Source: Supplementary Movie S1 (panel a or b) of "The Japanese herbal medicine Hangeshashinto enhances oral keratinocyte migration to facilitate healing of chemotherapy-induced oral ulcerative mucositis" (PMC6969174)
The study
The authors scratch cultures of primary human oral keratinocytes (HOKs), add HST, its component herbs or their ingredients, and follow the scratched area with an automated live-cell imager. They also use a rat model of chemotherapy-associated oral ulcers.

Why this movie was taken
It belongs to the basic description of the scratch assay. HOKs on collagen-coated 96-well plates were scratched with a WoundMaker, changed to medium with 2% serum, and imaged in an IncuCyte ZOOM every 2 h for up to 72 h. Part a is vehicle and part b is 100 µg/mL HST; nothing in the file says which this is, so the treatment is unsure. Single greyscale panel with no fluorescent marker described; the scratch runs horizontally across the field. The printed clock reads day 0, 0:00 in the first usable frame and day 2, 0:00 in the last. A scale bar at lower left is not legible.

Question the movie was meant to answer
What do the cells around a scratch do over time, and does the scratched area change under this treatment?

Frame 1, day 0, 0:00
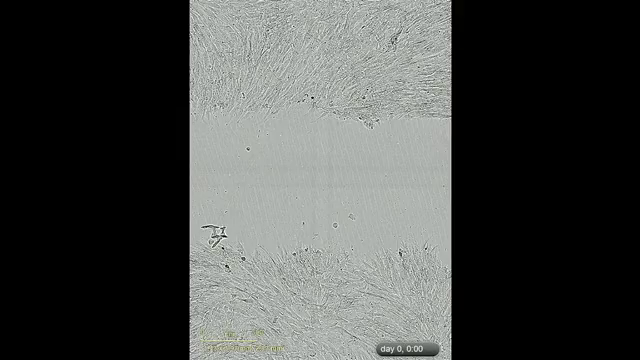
Two confluent sheets of cultured oral cells, described as primary human keratinocytes, face each other across a strip of collagen from which the WoundMaker has just stripped their neighbours. In the mouth, keratinocytes reseal an ulcer by loosening their junctions, extending actin-driven lamellipodia, gripping matrix through integrins and crawling over the bare bed, with division behind the front replenishing the sheet. The scratch supplies the triggers: lost contact on one side, free substrate, and probably factors such as ATP and EGF-family ligands released by damaged cells. With serum cut to 2%, proliferation is probably restrained but not abolished, so closure could reflect both movement and division. The experiment asks whether this response differs with HST or vehicle; which one this well received is unknown.

At time zero migration has yet to show. The gap is essentially cell-free, holding only a few rounded cells or fragments and a clump beside the lower sheet, probably scraped-off material. The margins are ragged, with slender cell ends jutting out, more likely left by tearing than newly extended. Within both sheets the cells are long, spindle-shaped and aligned in swirling streams, a pattern more typical of fibroblasts than of cobblestone keratinocytes, so cell identity or state deserves caution.

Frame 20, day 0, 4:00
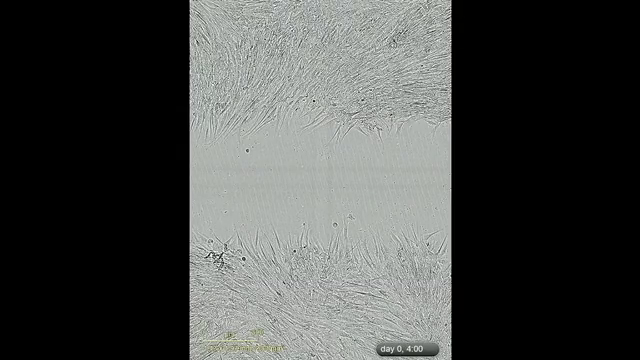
The cells bordering the scratch have switched to migration within four hours, and both sheets are sending slender, pointed cells onto the bare collagen. The response begins within the first hour and continues steadily, and by four hours about a sixth of the scratch is occupied. This is too early for division to explain much, so crawling and elongation probably dominate, with Rac-driven actin protrusion at free ends, new integrin grips and myosin pulling the bodies after them.

Starting orientation seems to set the pace. Where cells already pointed at the gap, along most of the lower margin and one half of the upper, they slide out along their long axes. Where cells lay parallel to the edge, in the other half of the upper margin and beside the clump below, the front hardly moves. In that upper half, only by three to four hours do some ends turn outward, as if they must repolarise first.

The front advances as separate spikes rather than a broad lamellipodial sheet, strengthening the doubt about typical keratinocyte behaviour. The clump drops back onto the lower sheet between one and two hours, fitting loose debris, perhaps dragged by cells beneath.

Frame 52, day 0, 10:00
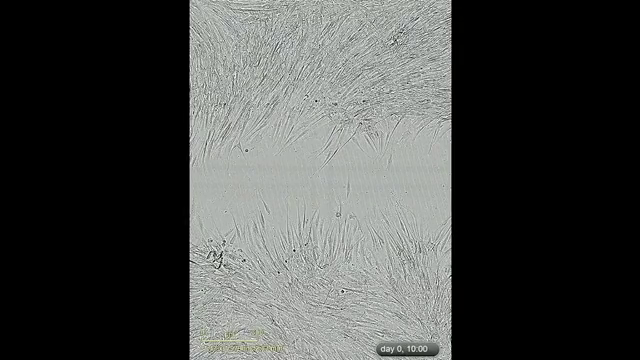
The cells are now crawling as loosely connected individuals rather than as a tight sheet. Over these six hours both fronts advance steadily, about a third of the scratch is now occupied, and near the middle the leading cells have almost met. A particle stuck to the collagen stays put while upper cells reach it, so this is true migration.

One lower cell pulls clear by about eight hours and continues alone as a slim bipolar spindle. Others move out with gaps opening between them, which suggests weak cell–cell adhesion and is closer to fibroblast or mesenchymal-like behaviour than to typical keratinocyte sheet migration.

Where upper cells lay parallel to the edge, single cells now point outward and lengthen while the dense margin behind them barely moves. This supports the idea that they must turn first, though cells from deeper rows could also be squeezing through. Persistent front–rear polarity, probably Cdc42- and Rac-driven, would keep them on course. From seven hours, compact round bodies appear in the sheets for a single hour each, chiefly in the lower sheet; they are probably cells rounding for mitosis, but too few to drive the advance. In the paired well about four-fifths of the scratch is still bare at this hour, but which well is treated is unknown.

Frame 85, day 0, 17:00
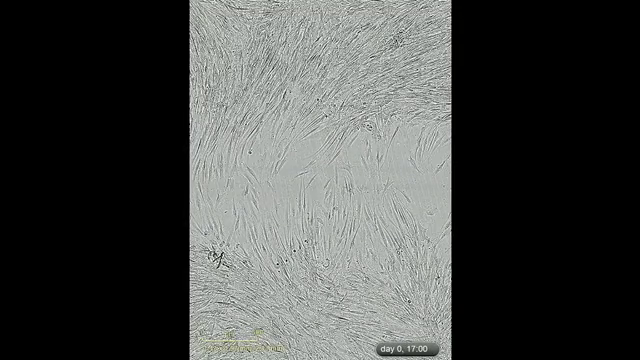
The two migrating populations are now meeting. By 17 hours, spindle cells from both margins share the middle of the scratch along about half its length. They slip into the same strip without forming a continuous seam, and bare collagen still shows between them. The wound is being colonised by scattered cells rather than sealed by a sheet. Several compact round bodies appear for only one hour each between 13 and 17 hours, among the migrating cells as well as in the lower sheet, as cells rounding for mitosis would. They are few, and the zone behind the lower front is thinned out, so spreading still contributes more than division.

Where upper cells began parallel to the edge, the dense margin has hardly moved, yet several single cells now lie well ahead with bare substrate behind them. Leaving the sheet, as well as turning, seems to limit progress here.

One forked cell at the upper front creeps forward for hours with two arms spread, and a slim spindle lies there by the end. If it is the same cell, one protrusion has probably won the competition for Rac activity and adhesion. Some meeting cells lie obliquely, perhaps from contact-induced repolarisation, but no collision can be followed clearly.

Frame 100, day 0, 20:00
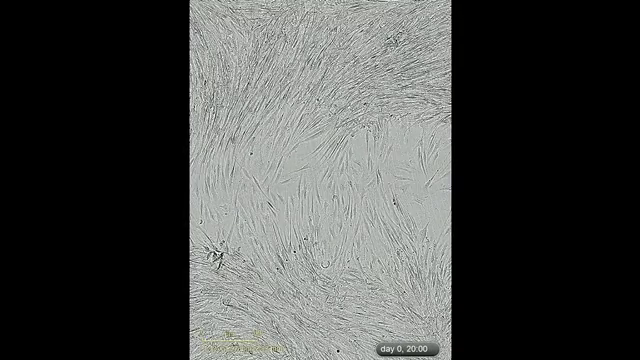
The two populations are now interleaving, and cells behind the fronts are following the leaders in. Where upper cells faced the scratch, a sparse patch behind their front at 17 hours fills with parallel spindles by 20, while a particle stuck nearby stays put. Feeding from deeper rows, probably guided by alignment with neighbours, explains this more simply than division.

Mid-scratch, upper and lower cells lie side by side with narrow bare lanes between them. They keep their elongated shape after meeting, so contact has not yet locked them into a sheet.

The parallel upper margin still barely moves, but a few more cells project from it, and those already out are splayed in several directions, perhaps because no neighbours align them. The lower margin beside the clump behaves similarly: its cells run along the edge and a bare pocket persists. Some cells are probably dividing as they migrate. A round body mid-scratch at 18 hours is gone an hour later, and at 20 two touching dark bodies lie in the lower stream where a single broad cell lay at 19, as a newly separated pair would. Without a DNA marker, overlying debris cannot be excluded.

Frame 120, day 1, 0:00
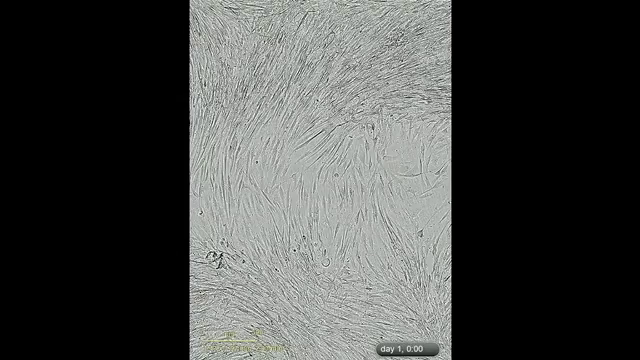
The cells are now packing the bridge they built across the scratch, and its remaining lanes narrow steadily over these four hours. Where upper cells faced the gap, they keep sliding forward along their long axes. The bare notch between two of their streams shrinks as parallel spindles enter from both sides. Beside it, a particle I had treated as fixed now creeps farther into the scratch, by about 8% of its original width, while another within the sheet stays put. A ring-shaped particle that started near the lower margin travels about twice as far the other way. Moving cells are probably carrying both, so the first no longer serves as a landmark.

Cells that meet mid-scratch line up into shared streams, most clearly in a curving bundle from the lower margin. Steric contact and mutual guidance probably favour this over junctional sealing.

The pocket beneath the parallel upper margin lags. Short cells continue to emerge, but those already outside lie crosswise or change direction, and one multipolar cell near the lower front hardly advances. Motility without a shared direction probably fills space inefficiently. At 23 hours a round body in the upper stream and a doublet in the lower sheet each appear only once, again probably mitoses.

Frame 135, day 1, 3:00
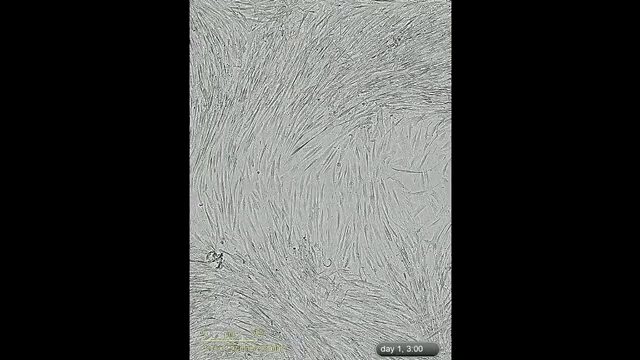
The two populations are still moving in opposite directions as they close the lanes between them. One particle keeps edging out with the upper stream, while the ring-shaped one, carried up from the lower margin, travels on toward the upper sheet at a similar pace. Another inside that sheet stays put, so this is not drift of the field. The cells are probably carrying both particles, with lower-margin cells still pushing up between their neighbours, so contact has not stopped crawling. Spindles in the notch between upper streams pack closer, though its leading cells advance only slightly.

Beneath the parallel upper margin, outward-pointing cells now form a fuller fringe. Beyond it, cells still lie crosswise, and the multipolar cell near the lower front loses its compact form by three hours, perhaps by spreading or elongating.

Cells are probably dividing inside the scratch. Two dark, rounded bodies appear only at one hour, and a doublet mid-scratch only at two. The body in the pocket sits where a spindle lay an hour before, and two spindles lie side by side there an hour later, as rounding and division would leave them. Passing debris is less likely, because it would not remove the spindle, though identities cannot be followed between hourly images.

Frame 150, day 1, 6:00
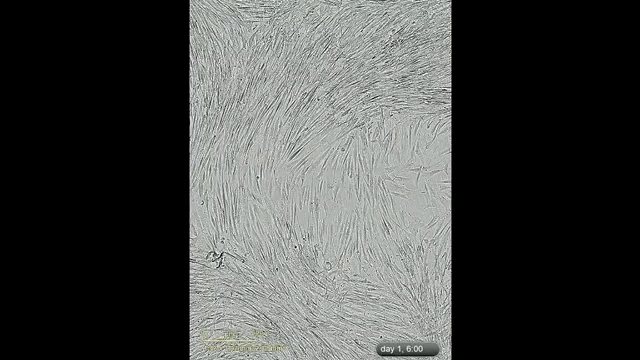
The cells are now redirecting themselves within the scratch as well as filling it. Beneath the parallel upper margin, the outward-pointing fringe grows denser and its spindles lie more nearly side by side, while the margin behind still hardly shifts. New arrivals are probably taking direction from neighbours, so that crowding supplies the guidance the first scattered cells lacked.

Farther out, order is still missing. The long, curved crosswise cell shortens by four hours, a dark, compact body sits on it at five, and a several-armed figure occupies the spot at six. Rear retraction followed by new, competing protrusions would explain this, but cells crossing or a division are possible, and bare collagen remains nearby.

Mid-scratch, the opposing traffic persists: the ring-shaped particle travels farther toward the upper sheet as the other edges outward, while the one inside that sheet stays put. The notch between upper streams keeps narrowing although its leading cells gain little, so infilling now outpaces advance there.

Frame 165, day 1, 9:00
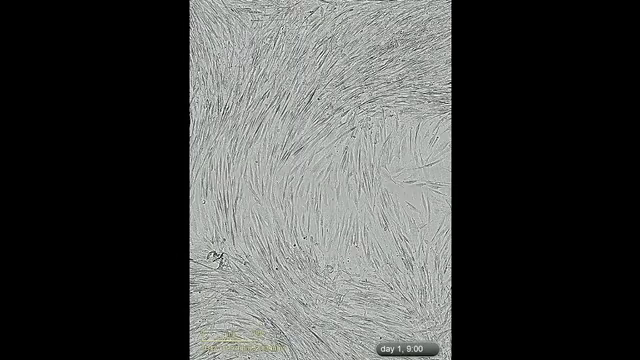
The cells are now turning the bridged part of the scratch into aligned streams, while the pocket beneath the parallel upper margin gains cells but remains poorly organised. In the notch between the upper streams, the close-set leading spindles separate slightly as neighbours slip alongside them, and below them cells line up into a curving bundle running toward the lower margin. Steric alignment probably drives this, still without an obvious epithelial seam.

Opposing traffic has changed balance locally. The dark particle that had edged outward turns back toward the upper sheet, most clearly by eight hours, while the ring-shaped one stalls close to that sheet and the reference particle inside it stays put. Cells from the lower margin probably now dominate near the dark particle, whereas the crowd at the sheet's edge may be stopping the ring.

In the pocket, the several-armed figure gives way to long, slender crosswise cells. This favours resolved protrusions or crossing cells over division at that spot. As these cells elongate and reorient, bare collagen in the pocket's centre falls from about half to two-fifths, its quickest gain since early in the day.

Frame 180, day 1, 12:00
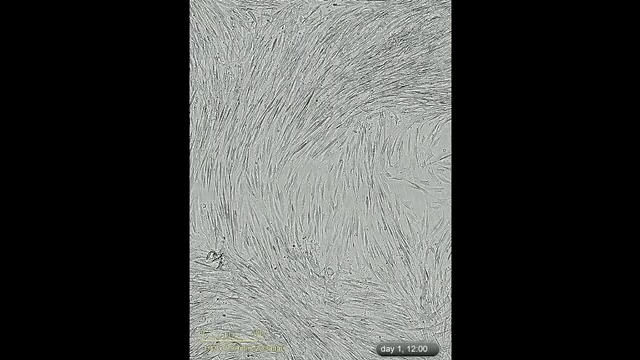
The cells are still recruiting into the remaining pocket, while the bridged region now changes mostly by small local rearrangements. Beneath the parallel upper margin, the fringe becomes fuller, with spindles reaching farther over the collagen, and cells from the lower margin point into the same space. The crosswise cells between them shift and partly break up as a group, but an open patch remains. Contact with the denser flanks is probably giving these wandering cells a direction, although cells overlapping or leaving would look much the same.

In the notch between the upper streams, one of the two separated leading spindles loses its strong outline by ten hours, while its neighbour barely advances. Flattening or slipping among neighbours is more likely than death, since no debris appears. Within the upper sheet, the reference particle and a long spindle beside it hardly move, so crowding may be slowing net travel there.

The ring-shaped particle reverses: having stalled near the upper sheet, it moves back toward the lower margin from ten hours on. If cells carry it, the local balance of traffic has turned, so they still crawl past one another inside the crowded bridge.

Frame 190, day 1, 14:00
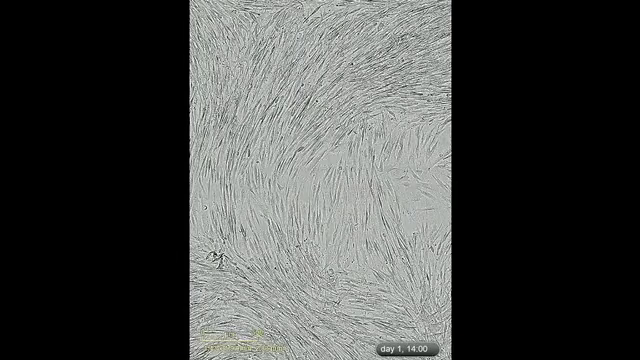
The cells in the remaining pocket are redistributing more than filling it. The long crosswise cells splay apart by 13 hours, and by 14 hours short, differently angled cells lie close to the fringe tips, with a thin one isolated farther out. The collagen between them and the lower front remains bare and the pocket's centre is slightly emptier than two hours before, so motility here is not yet net closure. Rear retraction and repolarisation toward neighbours would explain this, though identities cannot be followed through the hourly gaps. It tempers my idea that contact with the flanks was already guiding these cells in.

The bordering spindles are better ordered, as cells along the flank form a tighter bundle. The parallel upper margin still barely moves.

In the notch between the upper streams, the remaining dark leading cell shortens at 13 hours and is an oval by 14, so it has probably begun to loosen its grip. In the bridge, the ring-shaped particle keeps moving away from the upper sheet while the reference particle stays put, so crawling continues despite crowding.

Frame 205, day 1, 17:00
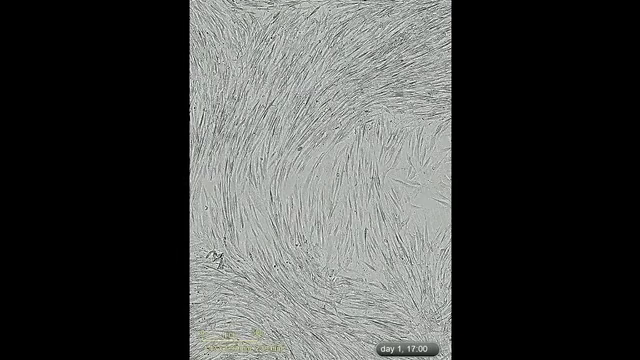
The cells around the remaining pocket keep changing places without closing it: about as much collagen is bare at 17 hours as at 14. Spindles from the lower front and the adjoining bundle border it, and a few crosswise cells still lie on the open patch. The parallel upper margin has hardly moved. Entry from the flanks is therefore probably balanced by cells leaving or retracting, as expected where neighbours are too sparse to hold a direction.

In the notch between the upper streams, the dark leading cell that had shortened stays compact and in place through 17 hours. Its adhesions have probably loosened, as in mitosis or dying; persisting for about three hours without daughters makes an ordinary division less likely, particularly as other round bodies in this field lasted only a single image, but does not exclude it. Neighbouring spindles curve past it into the bridge.

The ring-shaped particle keeps moving away from the upper sheet while the reference particle stays put, so traffic continues within the bridge.

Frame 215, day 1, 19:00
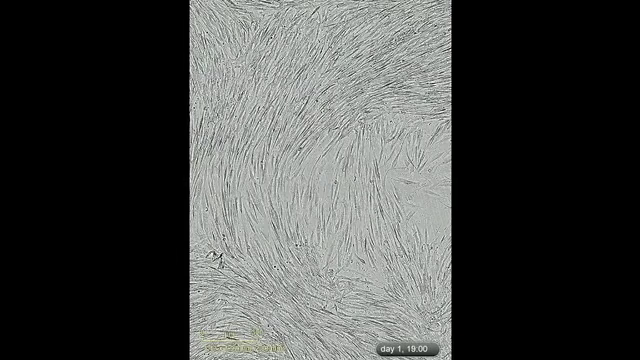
The cells are consolidating the bridge by sliding into its last thin lanes, while the remaining pocket gains little in these two hours. On the bridge side away from the pocket, a pale gap beneath the upper sheet fills with aligned spindles. The ring-shaped particle still edges toward the lower margin while the reference particle in the upper sheet stays put, so cells are probably still carrying it.

In the notch, the compact body remains in place through 19 hours, smaller and with a spindle lying along it. About five hours without daughters or movement fits a dying cell or its remains, with neighbours passing over, better than mitosis, though a cell arrested while rounded would look similar.

Around the pocket, several fringe spindles draw their tips together and the flanking bundle tightens. The crosswise cells become fainter or fewer, perhaps by flattening or moving away, leaving the collagen between them largely bare; steering toward neighbours is organising its borders more than closing it.

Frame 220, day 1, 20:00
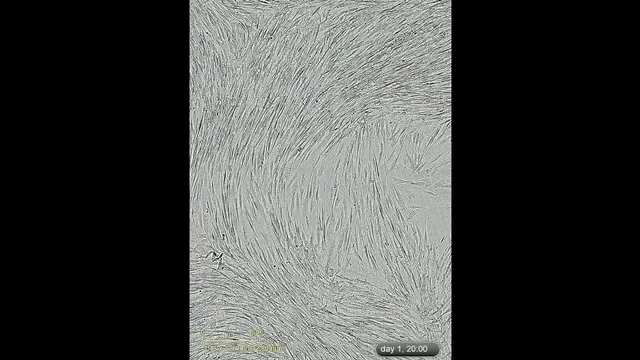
The cells are still crawling and reorienting, but in this single hour they close little further ground. In the remaining pocket, the crosswise cells that had faded now show as longer, thinner outlines, with a short angled cell near the flanking bundle. Flattening and re-extension would explain this better than departure, which I had left open at 19 hours. The fringe tips that had drawn together look looser and fainter, so that convergence was probably a passing contact rather than a lasting adhesion. Collagen between them and the lower front stays largely bare.

In the bridge, the ring-shaped particle moves slightly farther toward the lower margin, while the reference particle in the upper sheet and the dark one at that sheet's edge stay put. Cells therefore probably still slide within the aligned streams, while crowding limits net displacement behind them. No division can be identified.

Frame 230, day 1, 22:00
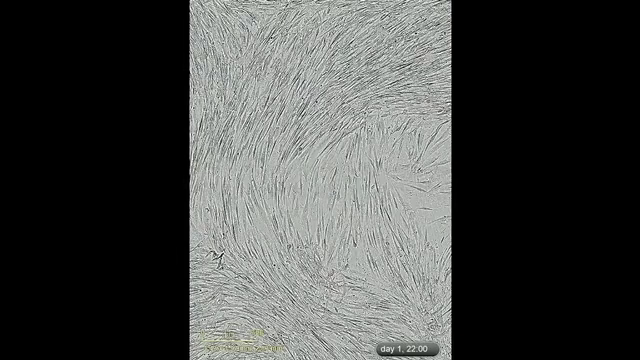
The cells around the remaining pocket are still exploring it, and slowly filling it too: its bare share falls by about a fifth in these two hours. The short angled cell beside the flanking bundle loses its outline by 21 hours, and by 22 several short, thin cells lie separately on the collagen toward the lower front. The long crosswise cells now fan out from the flanking bundle, with the fringe tips crowding close above them. Protrusion and rear retraction without lasting contacts would explain the changing outlines, with more cells entering from fringe and bundle, but cells cannot be matched across the hourly gaps. This weakens my preference for re-extension over departure at 20 hours.

In the bridge, spindles slip along the edge of the upper sheet and narrow the pale lane there a little, while the dark particle at that edge stays put. Where the bridge enters the lower sheet, a finely textured, less aligned patch becomes more obvious, perhaps because converging cells overlap or pile up; a focus difference could look similar. No division is identifiable.

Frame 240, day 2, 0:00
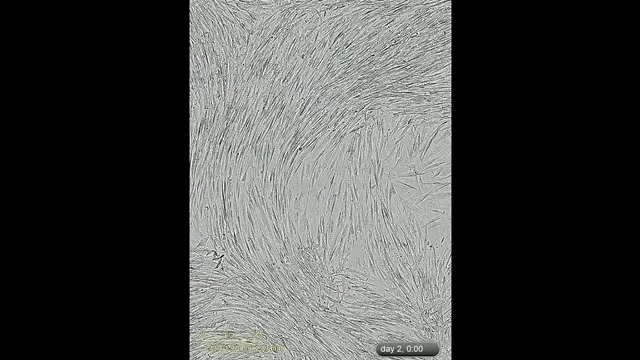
The cells end this two-day record still motile, with the wound bridged but not sealed. In the pocket beneath the parallel upper margin, the fan of crosswise cells loosens. By the last hour short spindles point in several directions across more of the collagen, some nearer the lower front. This spreads cells more evenly without joining the borders, as expected if each repolarises on its own with few aligned neighbours. The original dense margin still barely moves, but the fringe in front of it is now well filled.

In the bridge, spindles keep slipping past the dark particle fixed at the upper sheet's edge, and that edge blends further into the stream. A bare patch beside the textured junction with the lower sheet persists and looks slightly clearer, probably because cells bundle together and pull away from it.

About a tenth of the scratch is still bare here, against about three-quarters in the paired well at the same hour. Migration and alignment explain most of this closure; brief roundings earlier suggest that some cells also divided. One pair of wells cannot show that treatment caused the difference.

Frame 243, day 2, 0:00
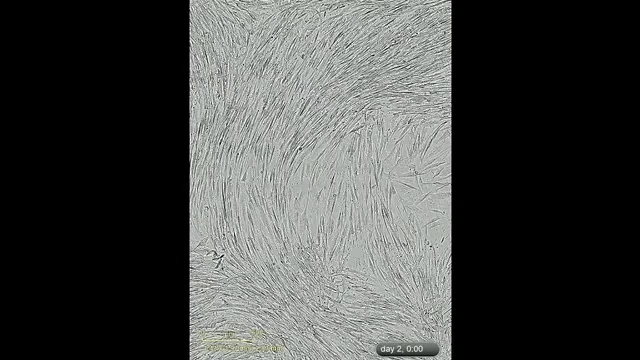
The cells show no change here: the clock still reads day 2, 0:00, and every spindle, the open pocket and the carried particles match the previous frame. This is almost certainly the same image held at the end of the movie, so the stillness doesn't mean that migration has stopped or that contact has finally arrested the cells.

The final state therefore stands as described. Aligned spindles bridge the scratch where cells first faced it, while scattered, differently angled cells leave collagen bare beneath the parallel upper margin. The assay could run to 72 h, so whether these cells would later have filled the pocket, by crawling or by division, remains unknown.

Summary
Scratching gives the bordering cells free collagen and loss of contact on one side. They respond by polarising, probably through Rac-driven protrusion, integrin grip and myosin contraction, and crawl in. Within four hours spindle-shaped cells extend from both margins. By 10 hours they advance as loosely connected individuals, and by 17 to 20 hours the two populations interleave mid-scratch. From day 1, 0:00 to 9:00 they pack the bridge and align into curving streams. A particle carried from the lower margin nearly to the upper sheet, then back from day 1, 10:00, suggests that cells keep sliding past one another after meeting.

Closure is uneven. Where upper cells first faced the gap, they bridge it. Where they lay parallel to the edge, the dense margin hardly shifts, and the few cells that leave it wander crosswise. That pocket stalls around day 1, 12:00 to 17:00, then fills slowly, but still holds bare collagen at day 2, 0:00; a smaller patch near the lower sheet opens again late. Migration and alignment explain most of the closure. At least a dozen compact round bodies or doublets, each present for a single hour and mostly between 7 hours and day 1, 2:00, suggest that some cells also divide, far fewer than the cells that fill the gap.

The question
The movie answers the first part clearly. Cells around the scratch elongate, crawl in from both sides, interleave and align, and the bare area falls to about two-thirds by 10 hours, one-third by 20 hours, one-sixth by day 1, 9:00 and one-tenth by day 2, 0:00.

The paired well, with a scratch of similar width, behaves very differently. Its cells send out long, thin processes and a few single cells, but the scratch stops closing after about 12 to 16 hours and stays about three-quarters bare; later its sheets loosen and dark rounded bodies collect. None of the single-hour round bodies is found there by the same criteria. The two conditions therefore probably differ in closure, but the movies do not name their treatment. The other file is numbered first, which hints that it is part a, vehicle, and this one part b, HST; that is a guess. Many edge cells in the other well also lie parallel to the scratch, and each condition has one well, so replicate measured areas are needed.

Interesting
1. The cells look and move like fibroblasts: spindle-shaped, streaming and leaving the edge singly, without an obvious epithelial seam. Wound-edge keratinocytes can become spindle-shaped, gain vimentin and migrate singly (PMC7596476), but here whole sheets in both wells are spindle-shaped at time zero, so wounding alone did not cause it. They could be contaminating fibroblasts or keratinocytes in a mesenchymal-like state. I am confident of the behaviour, not of identity. Staining for keratin 14, E-cadherin, vimentin and a fibroblast marker would test this.

2. Orientation at the edge seems to set closure speed, perhaps because parallel cells must turn and detach first. At 20 hours the half facing the gap is about 30% bare and the parallel half about 45%. I am moderately confident, from one field. Scratching sheets aligned on grooved collagen, along or across the grooves, would test it; nuclear tracking with EdU would separate migration from division and check the probable mitoses.

3. A textured, poorly aligned patch forms where the bridge enters the lower sheet, beside collagen that was nearly covered early on day 1 and then cleared again. Converging streams may create an alignment defect where cells pile up and pull away from neighbouring collagen. I am unsure, since focus could contribute. Orientation mapping, confocal height measurement and myosin inhibition would test it.

